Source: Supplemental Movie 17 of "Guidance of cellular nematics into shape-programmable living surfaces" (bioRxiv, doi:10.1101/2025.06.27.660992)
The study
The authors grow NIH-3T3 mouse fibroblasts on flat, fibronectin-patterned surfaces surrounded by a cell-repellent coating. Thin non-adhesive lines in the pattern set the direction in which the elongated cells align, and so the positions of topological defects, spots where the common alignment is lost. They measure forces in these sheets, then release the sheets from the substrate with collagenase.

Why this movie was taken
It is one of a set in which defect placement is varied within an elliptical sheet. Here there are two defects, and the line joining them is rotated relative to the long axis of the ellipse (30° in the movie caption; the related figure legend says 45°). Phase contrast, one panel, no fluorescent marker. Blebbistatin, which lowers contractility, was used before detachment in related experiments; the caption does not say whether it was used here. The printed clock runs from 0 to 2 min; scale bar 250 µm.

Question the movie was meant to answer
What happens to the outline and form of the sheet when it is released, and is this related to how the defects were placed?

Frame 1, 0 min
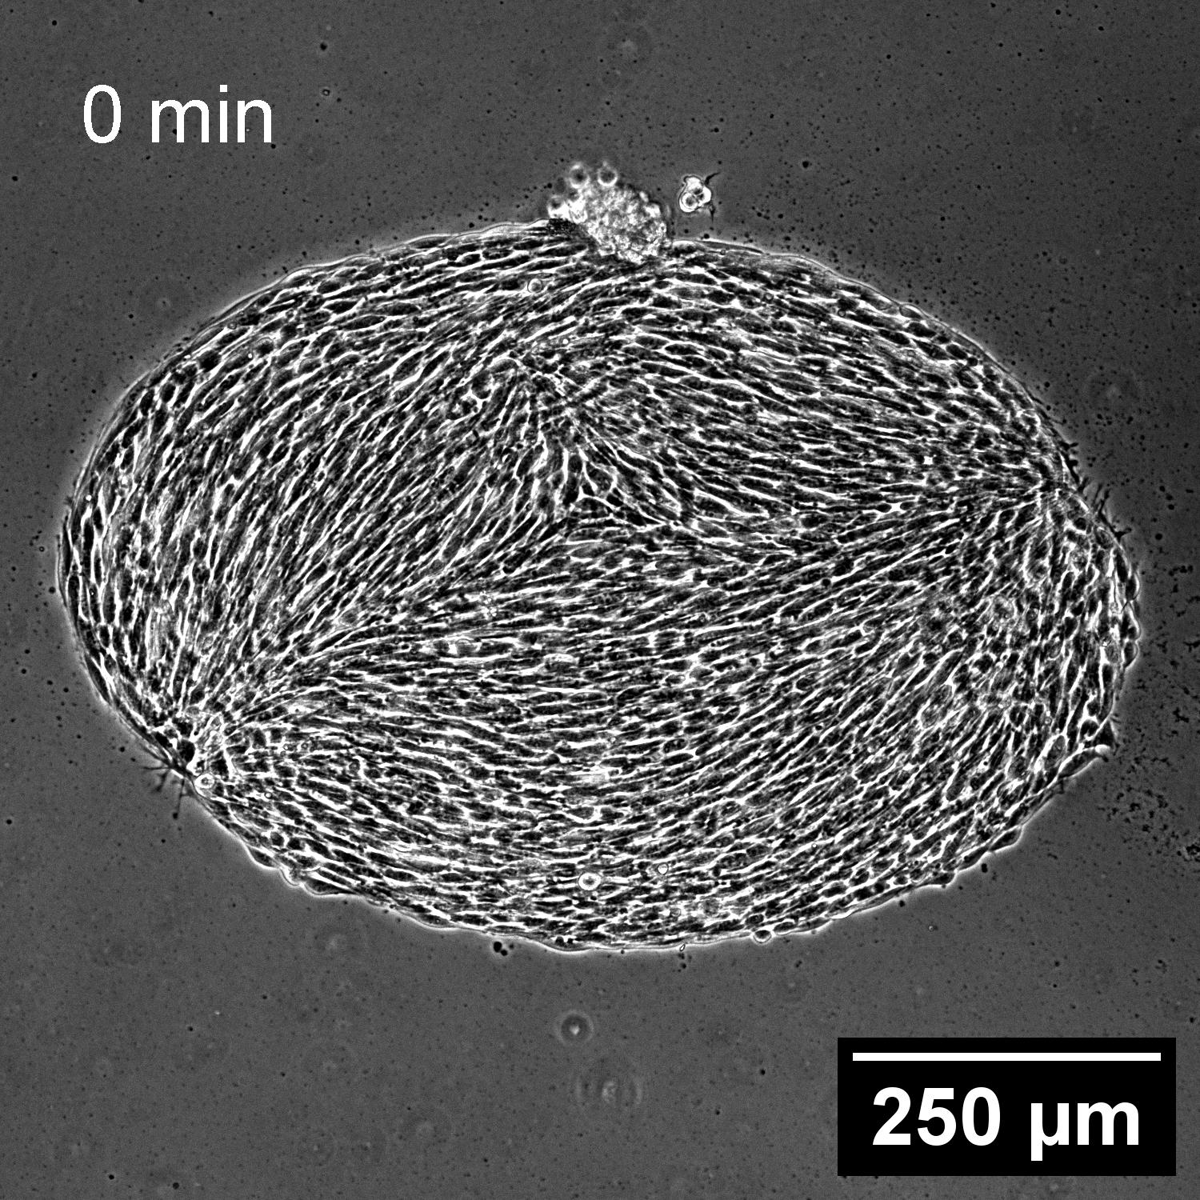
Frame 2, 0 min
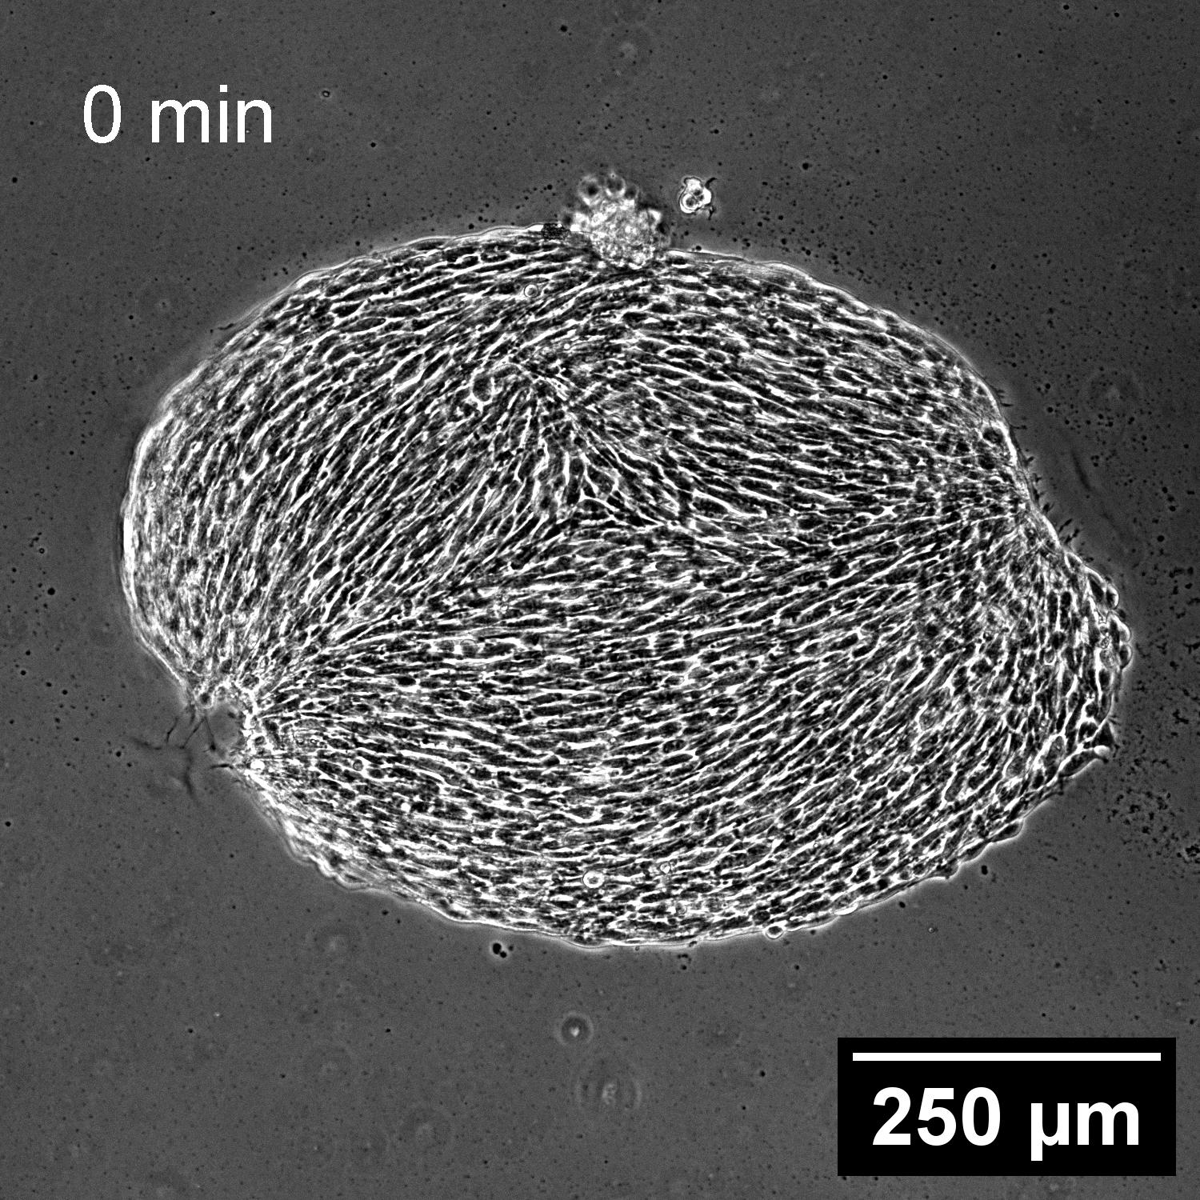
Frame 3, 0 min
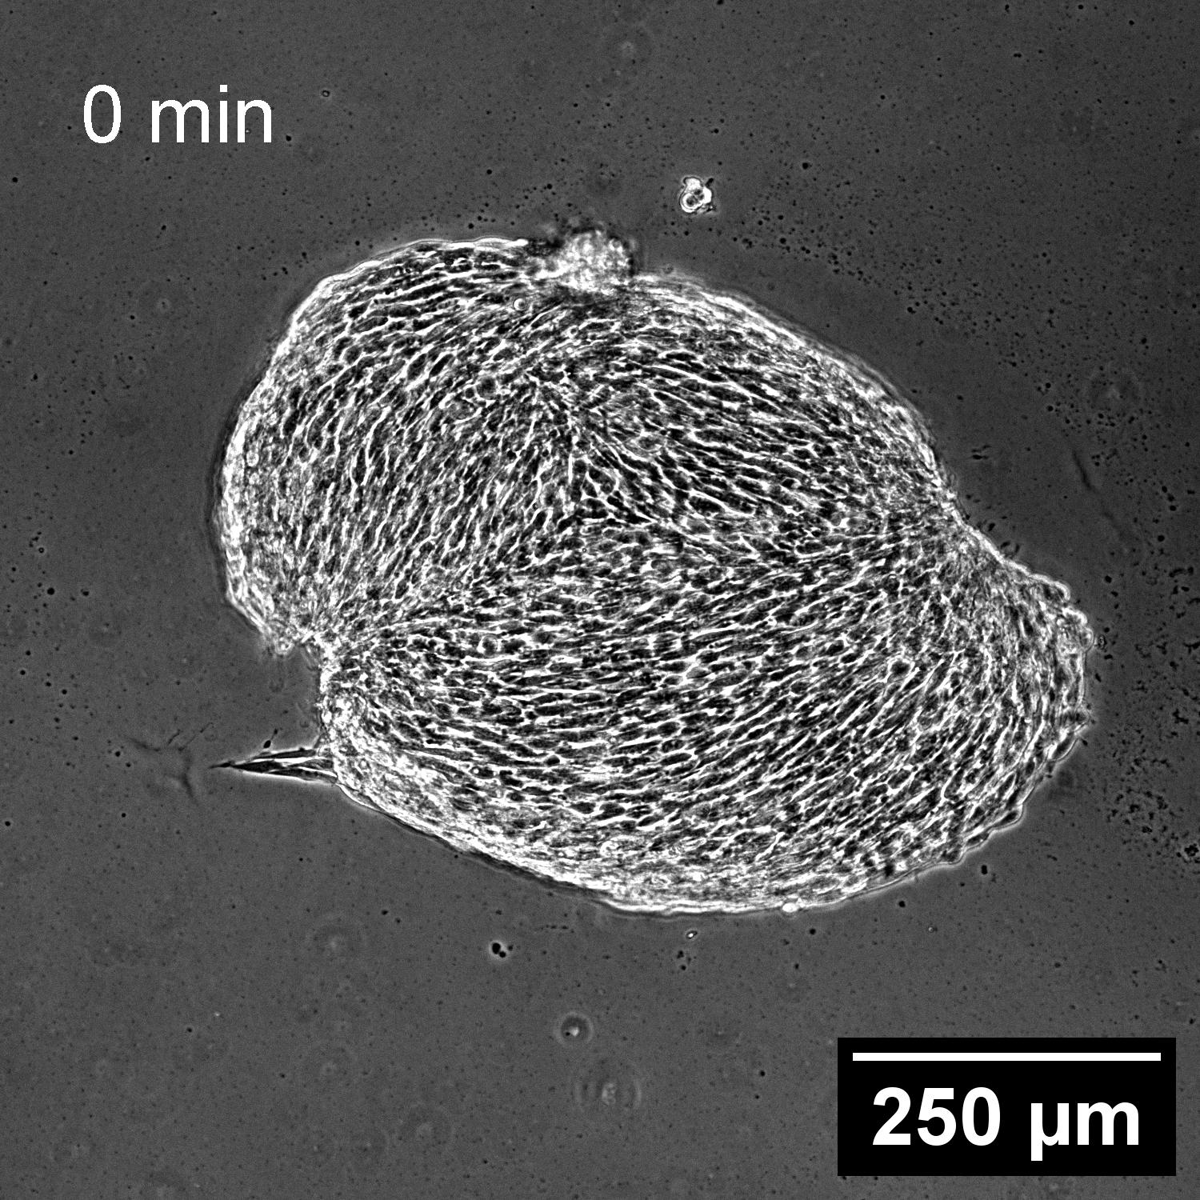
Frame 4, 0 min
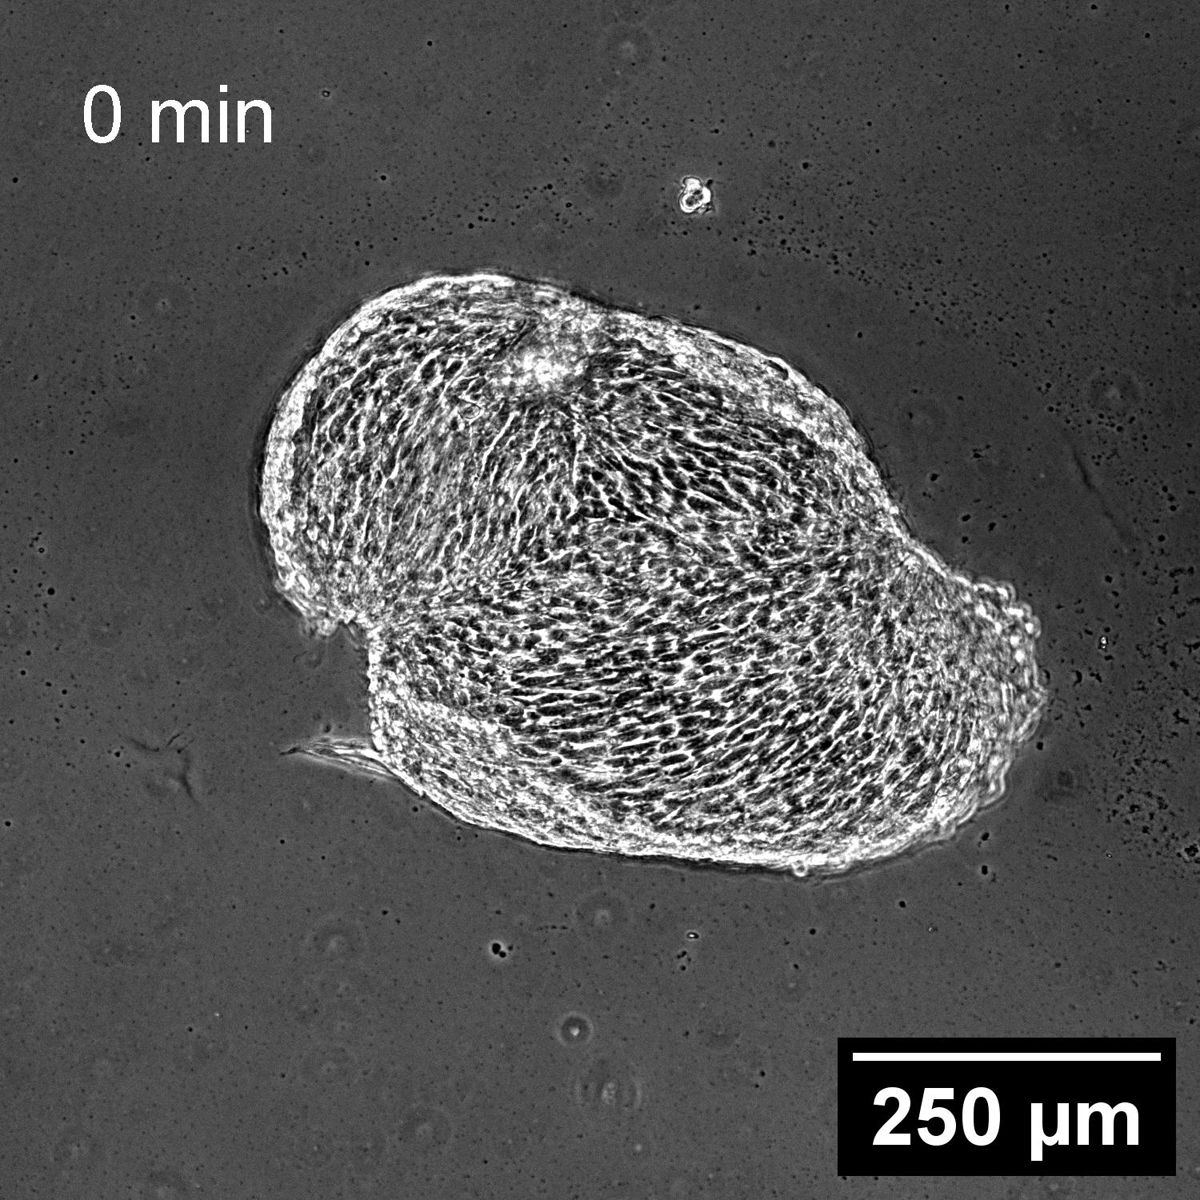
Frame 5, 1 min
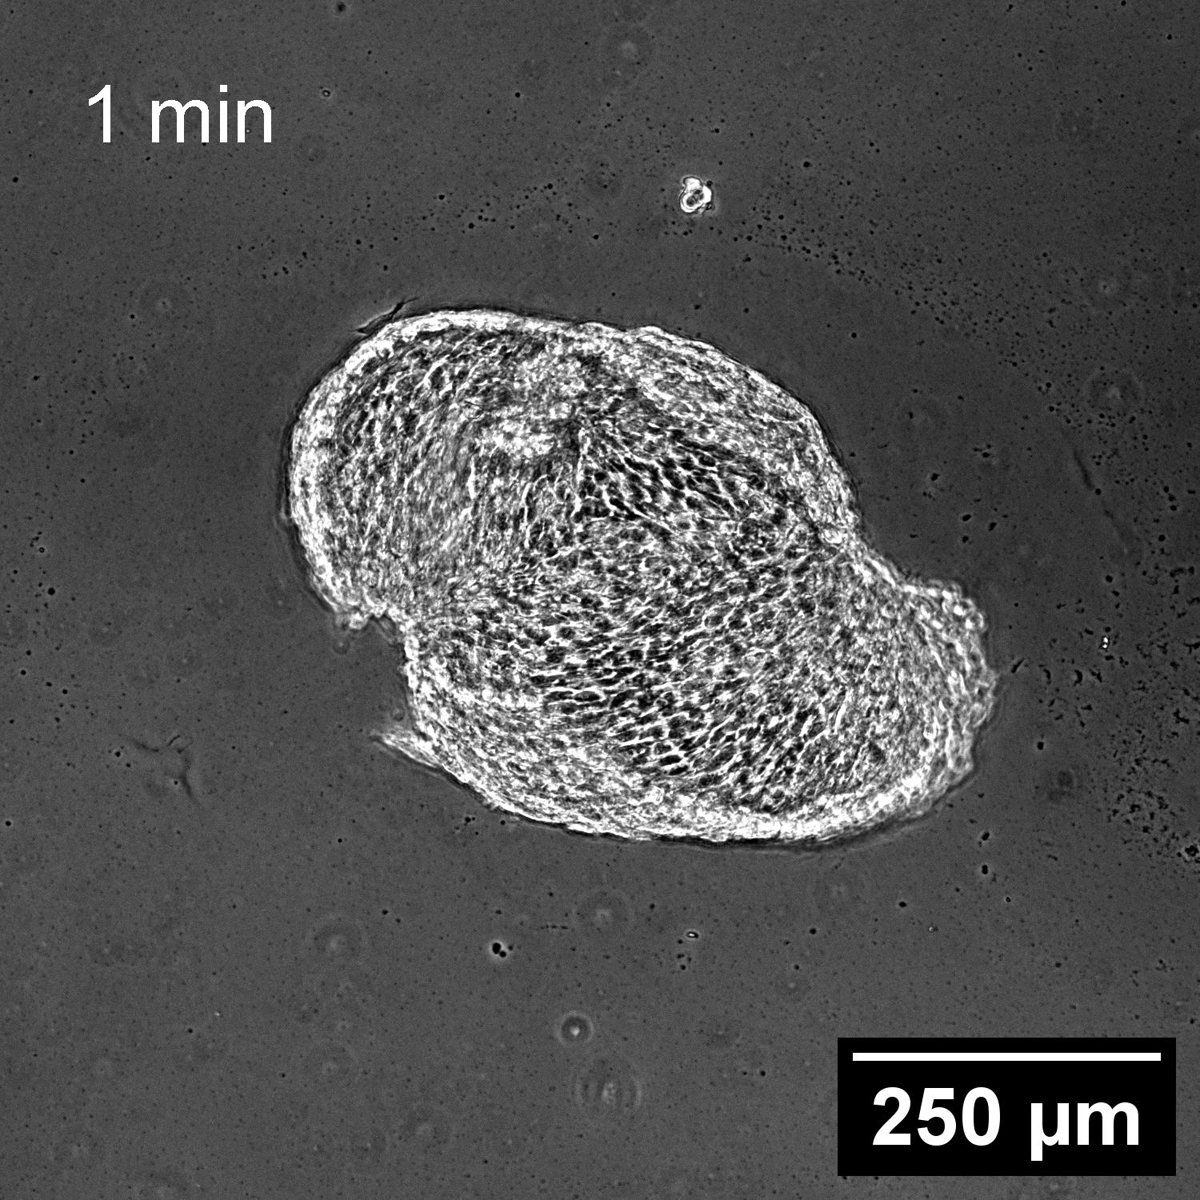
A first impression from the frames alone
Detachment starts at the defects: both end defects act as failure sites before most of the rim lets go. Seen: in frame 2 the margin has already drawn in beside both end defects while the long edges have barely moved, and both dents persist as notches through the sequence. Established: aligned fibroblasts pull mainly along their long axes, so converging rows can focus traction on a small length of edge. Inference: the defects may set where the tissue comes off as well as the direction in which it later contracts. The final form would then depend on release order as well as on the stored stress pattern. The left rim above the lower-left defect came in just as far in frame 2, so release was not confined to the defect points. The high curvature of the ellipse ends is a rival cause.

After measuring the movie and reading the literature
Sheet edge dents at defects, not first release
When this fibroblast sheet comes off its surface the edge does dent inward at both of its alignment defects, but a stretch of edge without a defect moved just as early, and in the sister sheets that could be compared defect sites led matched sites at only 4 of 10 places, so the idea that detachment starts at defects is not supported.

The tests that would settle whether defects are failure sites could not be run: fast imaging of first release, traction in this sheet, and whole-rim release. The one control for edge curvature came out against the claim.

A contractile fibroblast sheet can change outline on release because some edge lets go earlier, or because the freed tissue pulls harder in some directions. The first reader proposed the former, at the two +1/2 defects.

The dents are real at 2 of 2 defects. Between frames 1 and 2 the margin moved in 42 and 60 px there, against a median of 14.5 px, about 30 px more than nearby rim, and the notches persist. Release was staged: 61% of matched patches barely moved, and the lower-right rim had hardly begun.

But early movement was not confined to defects. The left rim, including a stretch with cells along the edge, moved 55-65 px in the same frame, and the left half led the right more than twofold. Uneven enzyme exposure or adhesion could do that; neither was recorded.

In S19, with defects on the flat flanks, nearly the whole rim moved together (ends 48.8 px, flanks 46.4 px). In S17 and the four S21 sheets, the defect outran positions of equal ellipse curvature at 4 of 10 sites (p=0.92). One S21 apex defect stayed a protruding point while other rim withdrew. Evidence the other way: a radius-normalised rank test over 16 sites favours defects (p=0.008), though it includes defects at curved ends, and the lower-left defect here far outran its mirrors. A brief or modest lead is not excluded.

Dents occur at 14 of 16 sites, but only 7 of 9 away from the ends, which is not significant. That contraction along the head-tail axis makes them is an inference from the paper's average force and velocity fields; correlation with cell-to-edge angle was weak. End geometry contributes too: ends outran flanks in 5 of 8 sheets.

The paper already says contraction and folding were initiated by the defects' retraction and shows this sheet in Fig. 5G. Its simulations free the shell at once. PMC13274700 reports maximal contraction along the director in detached fibroblast sheets (abstract only).

At the lower-left defect the margin opens as a hole bridged by strands; the right one shows none: one event, cause untested. Overall, the dents stand for this sheet; defects as first failure sites are not supported; interest is low.

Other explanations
1. Defects as true first failure sites. For: dents in frame 2; hole, strands and footprint at lower left; radius-normalised rank p=0.008; lower-left defect far ahead of its mirrors. Against: mirror test 4/10 (p=0.92, median ratio 0.91; step 2 4/10, p=0.77, ratio 0.85); raw rim percentile below 0.5 at 6 of 16 sites, as low as 0.10 in S21 top-right; the S21 bottom-left apex defect stays a protruding point while other rim withdraws (14.4 against 25.0 px). About 0.15 as a general rule.
2. Ellipse-end geometry. For: in the main movie movement follows curvature (rho 0.55) better than cell angle (0.31); ends clearly exceed flanks in 5 of 8 sheets (S17, S15, S13, S21 top-right and bottom-right). Against: about equal in 3 of 8 (S19, S21 top-left and bottom-left); uniform shrinkage alone gives a ratio near 1.4-1.5, close to the two S21 cases. A likely contributor, about 0.4 (not exclusive).
3. Uneven enzyme exposure or adhesion. For: side asymmetry in S17 (46.5/19.2 px) and S13 (27.0/59.3 px). Flow was not recorded: untested. About 0.5 (not exclusive).
4. Segmentation or display artefact: unlikely; dents visible by eye and outlines checked.

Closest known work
Nearest, opened: the source preprint 10.1101/2025.06.27.660992, same movie, which already states that defect retraction initiates contraction. Left as new: only the check that release order is not led by defects at matched sites (4 of 10), and one margin hole.
PMC13469578 (opened, passages): simulated epithelial monolayers in which +1/2 defect pairs concentrate strain and start holes; interior and flow-driven, not margin peeling.
PMC5988777 (opened, passages): patterned myofibroblast sheets on thin films; stress and organisation, no detachment order.
PMC13274700, Actuation of Cell Layers in Three Dimensions (abstract only): fibroblast sheets contract most along the director on detachment; likely the nearest outside paper, but its movies and text were not read, so it may report release order.
PMC6398478 (abstract only): contractile stress detaches epithelium in tubes.
PMC10019763 (abstract only): myoblast sheets as contractile nematics.

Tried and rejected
Tests the failure-site claim needs but which could not be run: several frames per second at first release (here tens of seconds between frames), traction maps of this sheet, and a release that frees all the rim at once. Run and against the claim: same-curvature mirror test. Run and partly for it: radius-normalised rank test (p=0.008), not accepted as proof because it pools defects at the ellipse ends; the mirror test does not reproduce it, but S19, S15 and S13 cannot enter that test since their mirror sites are themselves defects, leaving 10 sites and low power. First vector-flow attempt left many unmatched rim patches, the denser one still did. The rule that perpendicular cells retract first was dropped (rho 0.31 and 0.13). S21 frames are stored in triplicate; only distinct frames were used. S21 defect angles were read by hand from the authors' insets; its bottom-right scale-bar corner was replaced by a fitted ellipse.

